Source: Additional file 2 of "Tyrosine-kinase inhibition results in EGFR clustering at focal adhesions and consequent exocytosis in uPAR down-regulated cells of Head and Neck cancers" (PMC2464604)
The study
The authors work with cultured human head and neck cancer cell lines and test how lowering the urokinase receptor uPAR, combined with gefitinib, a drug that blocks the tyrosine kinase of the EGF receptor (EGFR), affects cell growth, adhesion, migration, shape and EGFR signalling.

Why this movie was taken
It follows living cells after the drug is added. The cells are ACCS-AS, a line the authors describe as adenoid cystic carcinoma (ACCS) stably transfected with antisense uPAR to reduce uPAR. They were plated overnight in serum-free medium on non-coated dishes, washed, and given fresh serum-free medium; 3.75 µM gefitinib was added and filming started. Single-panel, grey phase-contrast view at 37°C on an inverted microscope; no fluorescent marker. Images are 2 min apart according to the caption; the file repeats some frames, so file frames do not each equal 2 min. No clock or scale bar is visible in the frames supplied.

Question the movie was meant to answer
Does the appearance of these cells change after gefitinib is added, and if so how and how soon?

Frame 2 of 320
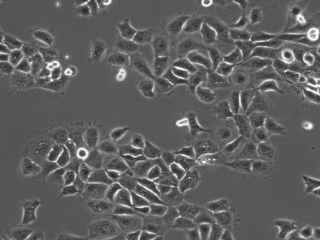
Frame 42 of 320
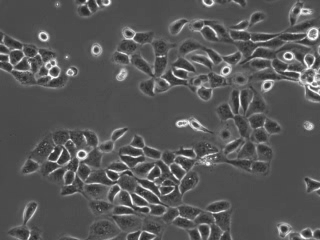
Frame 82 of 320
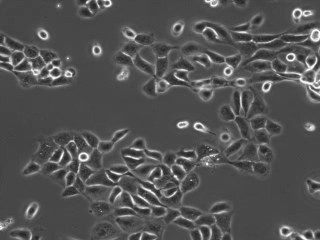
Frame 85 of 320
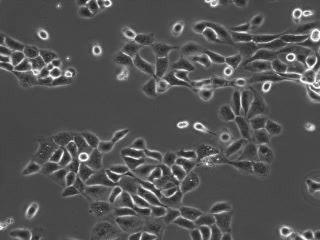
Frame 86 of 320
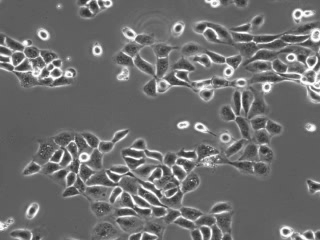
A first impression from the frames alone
Contraction comes in two waves separated by a near-pause. Seen: margins lose lamellae and poorly supported cells round by about frame 42-82. The islands then change little until about frame 166-194. After that, links part, flat margins become taut and some spread cells collapse (frames 206-316). A simple exponential relaxation would not give a late acceleration. Inference: the first wave is loss of protrusion when EGFR input falls, and the second is slower failure of adhesion, junctions or survival signalling, or a tension threshold that is crossed only after the margins are gone. An untreated control is missing, and refocusing near frame 201 affects part of the area measurement.

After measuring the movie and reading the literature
Islands shrink early, slow, then open gaps
After the drug is added, these cancer-cell islands first pull in their outer edges, then lose area more slowly, and later lose it faster again as gaps open between cells and some cells collapse, but few individual places or edges go through all three stages.

Three limits come first. There is no untreated movie; the one other movie that could be measured shows no second contraction; and few places go through all three stages, 13 of 93 tiles and 5 of 100 margin rays. So 'contraction in two waves' describes the sum over the field better than it describes a cell or an edge.

In that sum, the pattern is there. Early on, ruffled free edges pull in and weakly supported cells round up; about 90% of the net area lost from frame 4 to 83 lies near the original outline. From about frame 93 to 198 area changes little, and from 203 to 318 it falls again at about the early rate.

The pause is partly optical. Brightness jumps at frame 85-86, and refocusing between the images at 198 and 203 trims about 0.4 pixel of halo from every outline. Charging that whole step to the quiet period turns the near-pause into a slowdown to roughly half the later rate. The late excess remains: 19.7 px per frame, interval 8.4 to 32.3, in 4 of 4 regions, with 56 of 93 tiles faster late and 30 slower. It survives removal of the ten most favourable tiles. The bridge hardly pauses at all; its links are already parting by frames 163-198.

The late phase looks different in kind. More of the loss is interior, 2471 against 1803 px near margins. Strands break and cells collapse at frames 253-273 in the upper island and bridge, while gaps widen more gradually in the lower-left island. Typical tissue motion does not rise again; only the fastest tenth does. This favours accumulating gap opening and local failure over a second shared contraction, without excluding the latter.

Cause is untested. Tension, adhesion failure and survival failure all remain possible, as does drug-independent stress. The paper's blot shows phospho-ERK nearly gone by 30 minutes in this line and no clear later step, but it samples only 30 min, 60 min and 6 h.

The paper already reports the order, rounding followed by loss of contacts, but no time course or pause. A blot is deposited under a movie caption, so the frame interval and cell line need confirming. The nearest other paper opened reports gefitinib-induced detachment in breast cancer cells. What is new is a measured slowing and resumption in one field, of modest interest.

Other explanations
1. One continuous relaxation distorted by imaging (0.15). For: brightness jump at 85-86, start-up drift, halo loss at 198-203; four hand-placed margin kymographs mostly smooth; margin rays show equal numbers moving in the quiet period plus step and late (26 and 26 of 100). Against: late excess with the whole step charged to the quiet period is 19.7 px/frame (8.4-32.3), in 4 of 4 regions.
2. A true second tissue-wide contraction (0.15). For: all 4 regions lose area faster late; an upper-left flank of the lower island becomes taut. Against: median motion flat, 13 of 93 tiles and 5 of 100 rays with all three stages, S1 without a second wave.
3. Drug-independent stress: medium change, thermal shift, serum-free culture, phototoxicity (0.1 as main cause; may contribute to either phase). For: no vehicle movie; filming starts at drug addition. Against: the paper finds more rounding in ACCS-AS than ACCS, but both received drug, so it is not excluded.

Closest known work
Nearest: PMC2464604 (opened, source paper): same movie, same order of rounding then contact loss; it lacks the time course. Left as new: the measured slowing and renewed loss in one field.
PMC6721407 (opened in passages): EGFR-degrading compounds and gefitinib detach MDA-MB-468 cells in serum-free medium at 6 h; the compounds reduce adhesion quickly. Same kind of effect, other cells, no two-phase imaging curve in the passages read.
PMC5387130 (opened in passages): dasatinib raises permeability within 5 min and retracted, rounded endothelial cells are shown at 60 min, RhoA-ROCK dependent; other drug and cells.
PMC13370384 (opened in passages): partial myosin inhibition lowers junction rupture in stretched MDCK islands; general support for tension, no EGFR drug.
PMC6438513 (abstract only): 'biphasic' is growth dose response, not time.

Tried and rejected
Wide-window area mask: included halos, and at its high threshold hid the first phase. Bright and dark fractions followed illumination and focus. Filled outline unstable as gaps opened and closed. Component counts 7-10 throughout because halos bridge cells, so they cannot count link breaks. Blur moved area only 0.003-0.006 and did not reproduce the refocus step; only 3 isolated rounded cells could be used, drifting both ways before the step. My first tile test (13 of 64, r=-0.44) selected tiles on their loss and was replaced by 93 tiles chosen at frame 4. My first statement that late change was confined to the upper island and bridge was too narrow: area loss is faster late in all four regions. Second signalling step checked on Figure 4, not favoured. Ten literature searches, titles and abstracts only, found no two-phase time course for an EGFR inhibitor.

